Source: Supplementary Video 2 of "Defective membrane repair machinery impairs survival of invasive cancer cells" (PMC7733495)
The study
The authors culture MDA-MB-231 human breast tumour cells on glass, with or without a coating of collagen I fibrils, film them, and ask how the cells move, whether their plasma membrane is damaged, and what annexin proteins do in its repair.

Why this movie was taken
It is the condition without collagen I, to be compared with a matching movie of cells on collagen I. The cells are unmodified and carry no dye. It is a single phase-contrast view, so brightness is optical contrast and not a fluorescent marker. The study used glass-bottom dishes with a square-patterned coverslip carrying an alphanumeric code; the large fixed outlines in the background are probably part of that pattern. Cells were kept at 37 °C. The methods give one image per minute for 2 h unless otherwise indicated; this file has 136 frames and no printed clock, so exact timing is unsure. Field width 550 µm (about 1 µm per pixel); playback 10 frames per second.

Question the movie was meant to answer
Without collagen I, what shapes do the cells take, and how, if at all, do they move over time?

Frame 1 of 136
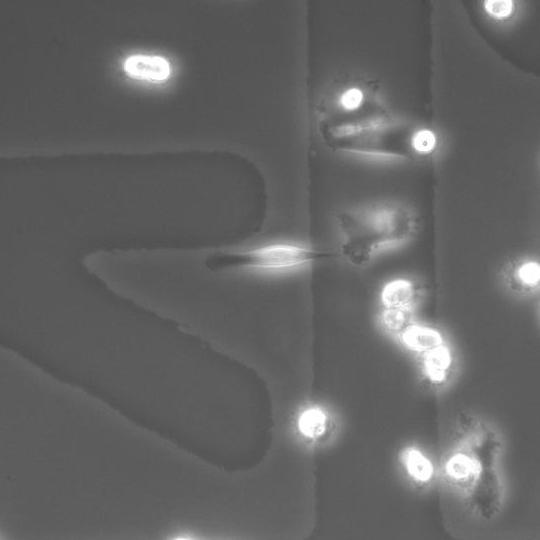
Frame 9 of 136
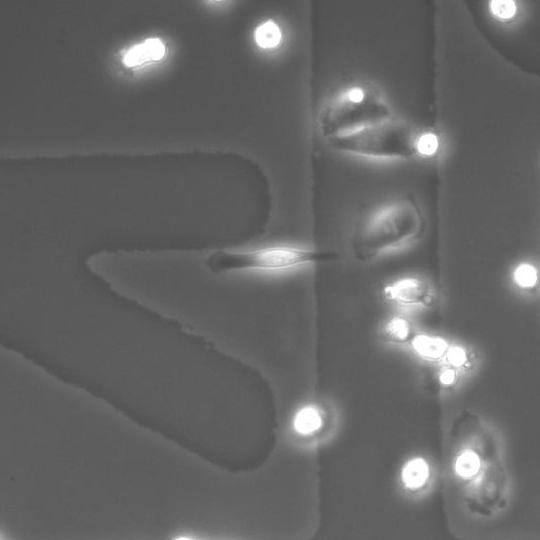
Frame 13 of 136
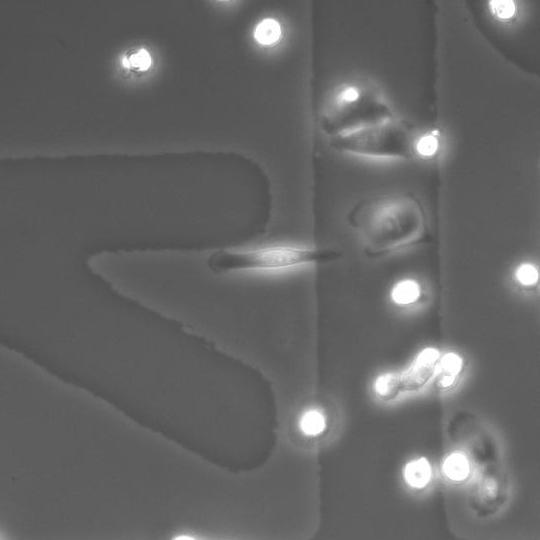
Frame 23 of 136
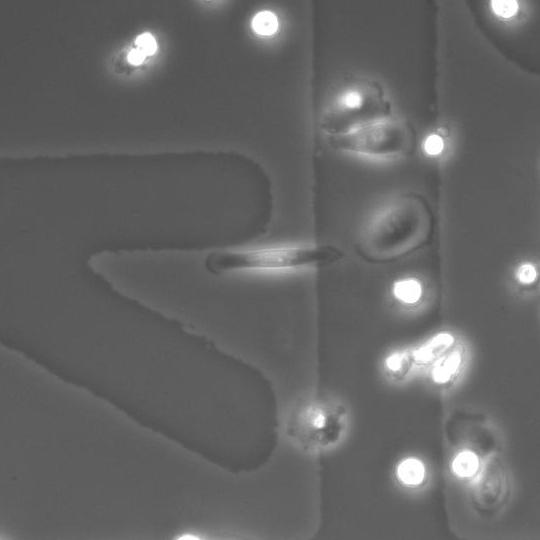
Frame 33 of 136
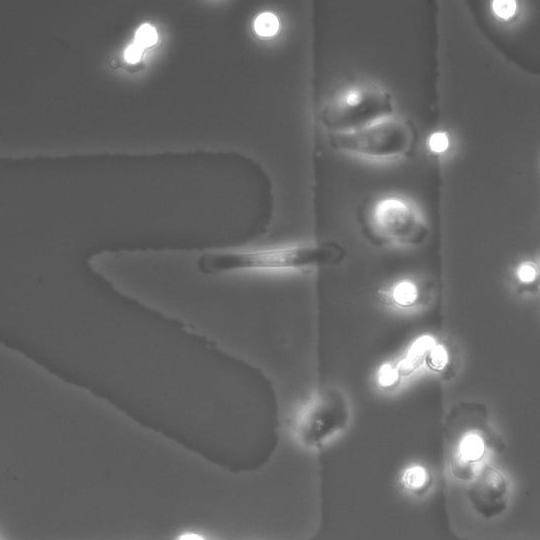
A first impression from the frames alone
The only spindle cell is collinear with a pattern edge and loses its shape as its rear leaves that edge. Seen: the long axis lies almost exactly along the letter's lower outline, with the rear process beside that edge. When the rear pulls in past the end of the arm (37-49), the cell becomes a short oval and then a fan. Known: many cells elongate along grooves and steps (contact guidance). Inference: the spindle may be a topographic effect of the coded coverslip and not a free shape on bare glass, a confounder when comparing shape with the collagen condition. It is one cell, so coincidence is possible.

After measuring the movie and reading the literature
Lone spindle cell beside a pattern edge: probably chance
One long thin cancer cell in this film lies parallel to an outline on the coded glass and shortens when its tail lets go, but its tail sits slightly away from the outline and loosens before leaving it, and long cells in two related films mostly ignore such outlines, so chance is the likelier reading of this single case.

The decisive tests are missing: no second collagen-free wild-type movie, no pattern height, no adhesion marker. The claim rests on 1 cell in 1 movie, so its cause stays untested.

In this field one MDA-MB-231 cell on uncoated glass is a long bipolar spindle while the others are round or spread. The first reader noticed that it lies along a letter outline and shortens when its tail leaves it, and suggested that the pattern holds its shape.

The parallelism is real. After drift correction the arm's straight lower edge runs at -1.7° and the line joining the cell's two processes at about -3.2° from frame 9 to 42. The shortening is real too: from about 140-155 px to about 75-80 px between frames 42 and 47-49, then a fan.

Three details weaken the causal reading. The rear process stays about 10-12 px below the edge in 16 of 16 printed frames, although the halo hides the body and contact there is possible. The arm curves away at x of about 241-245 and ends at about 266, while the cell reaches x of about 320-340 and crosses a perpendicular line. And the tail narrows by frames 38-41 and has recoiled to x = 227 in frame 43, still beside the straight edge, passing its end only at frame 44. This looks like ordinary tail detachment, which is an inference.

Two other movies give no support. On collagen, 1 of 17 near-edge instances was within 10° of the edge, median 57°; on gelatin, in annexin-deficient cells, 1 of 20, median 42°. These were hand-marked, not blind, with repeats of some cells, and coating could mask a weak cue.

Against my reading: so close a match has a chance of about 2-5% for one random axis, although the cell was chosen because it matched. A disc cell straddling another pattern line in the same movie looks longer along that line in frames 95-110 (by eye; not measured). Guidance during spreading, before filming, is also open. I put chance plus tail release at about 70%, and guidance in some form at about 27%.

The paper shows this cell as the blue asterisk in Fig. 1a and plots its track in Fig. 1b, including the short form at 120 min, without mention of the pattern's effect in the passages read. Guidance by etched grooves is well documented, also for this cell line in channels and aligned collagen. As a confounder of the collagen comparison, the point is weak. By inference from Fig. 1a, the movie may run at about 2 min per frame and 0.64 µm per pixel.

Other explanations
1) Contact guidance by relief or an adhesive difference at the code edge, with loss of shape on leaving it (the reader's inference): about 0.15. For: near-parallel axis from frame 9 to 42; the disc cell elongated along another edge (by eye). Against: the gap, the part of the cell beyond the edge, tail release before leaving, no alignment in Videos 1 and 7. Pattern height and chemistry are not given in the passages read.

2) Orientation biased by the edge during spreading, before the movie began, with the later shortening unrelated: about 0.12. It fits the late tail release. Not testable here.

3) Alignment with something else, such as contact with the neighbour to the right, toward which the thin front process reaches in frames 1-5: about 0.03. Against: the process stays straight after that neighbour rounds up.

Artefacts: drift and duplicated frames do not explain the shortening, and the pattern stays sharp by eye through it. Phase halo does hide the body outline.

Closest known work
Nearest opened: PMC10709656. Hs27 fibroblasts on etched quartz grooves 330-1000 nm deep align and elongate. Same: elongation along etched relief. Differs: repeated 2-10 µm grooves and fibroblasts, not one edge; flat controls also had a mean aspect ratio of 4.81, so elongation without relief occurs there.

PMC5997297 (opened): MDA-MB-231 cells guided in 10 µm microchannels and aligned collagen. Same cell line; differs in strong confinement or fibres.

PMC12945560 (opened): gridded-dish protocol; the passages returned describe an engraved coordinate plane used to find cells and did not mention alignment to it.

PMC3504005 (abstract only): silk film edges guide corneal epithelial cells. PMC3086868 (abstract only): keratocyte shape depends on adhesion strength, with a fan at intermediate adhesion.

Left as new: only the possibility that a finder-grid outline biases MDA-MB-231 shape on uncoated glass. These few searches found no paper reporting it, and the evidence here does not establish it.

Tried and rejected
Automatic segmentation of the whole spindle captured only the bright core, giving a mean axis of -8.8° and aspect ratio of 1.5; it was replaced by tracing the dark processes and a span along the axis. Automatic detection of elongated cells failed its positive control: it missed the visible spindle and marked pattern edges. It was rejected for hand-marked axes, which are not blind and include the same cell at more than one time. Video 6 was not scored, because pattern edges are faint and clumps large. The sequence in the Video 3 folder was not scored. The disc cell's elongation along the x = 435 line was not measured. No formal near-versus-away test was run, as the instances are not independent.

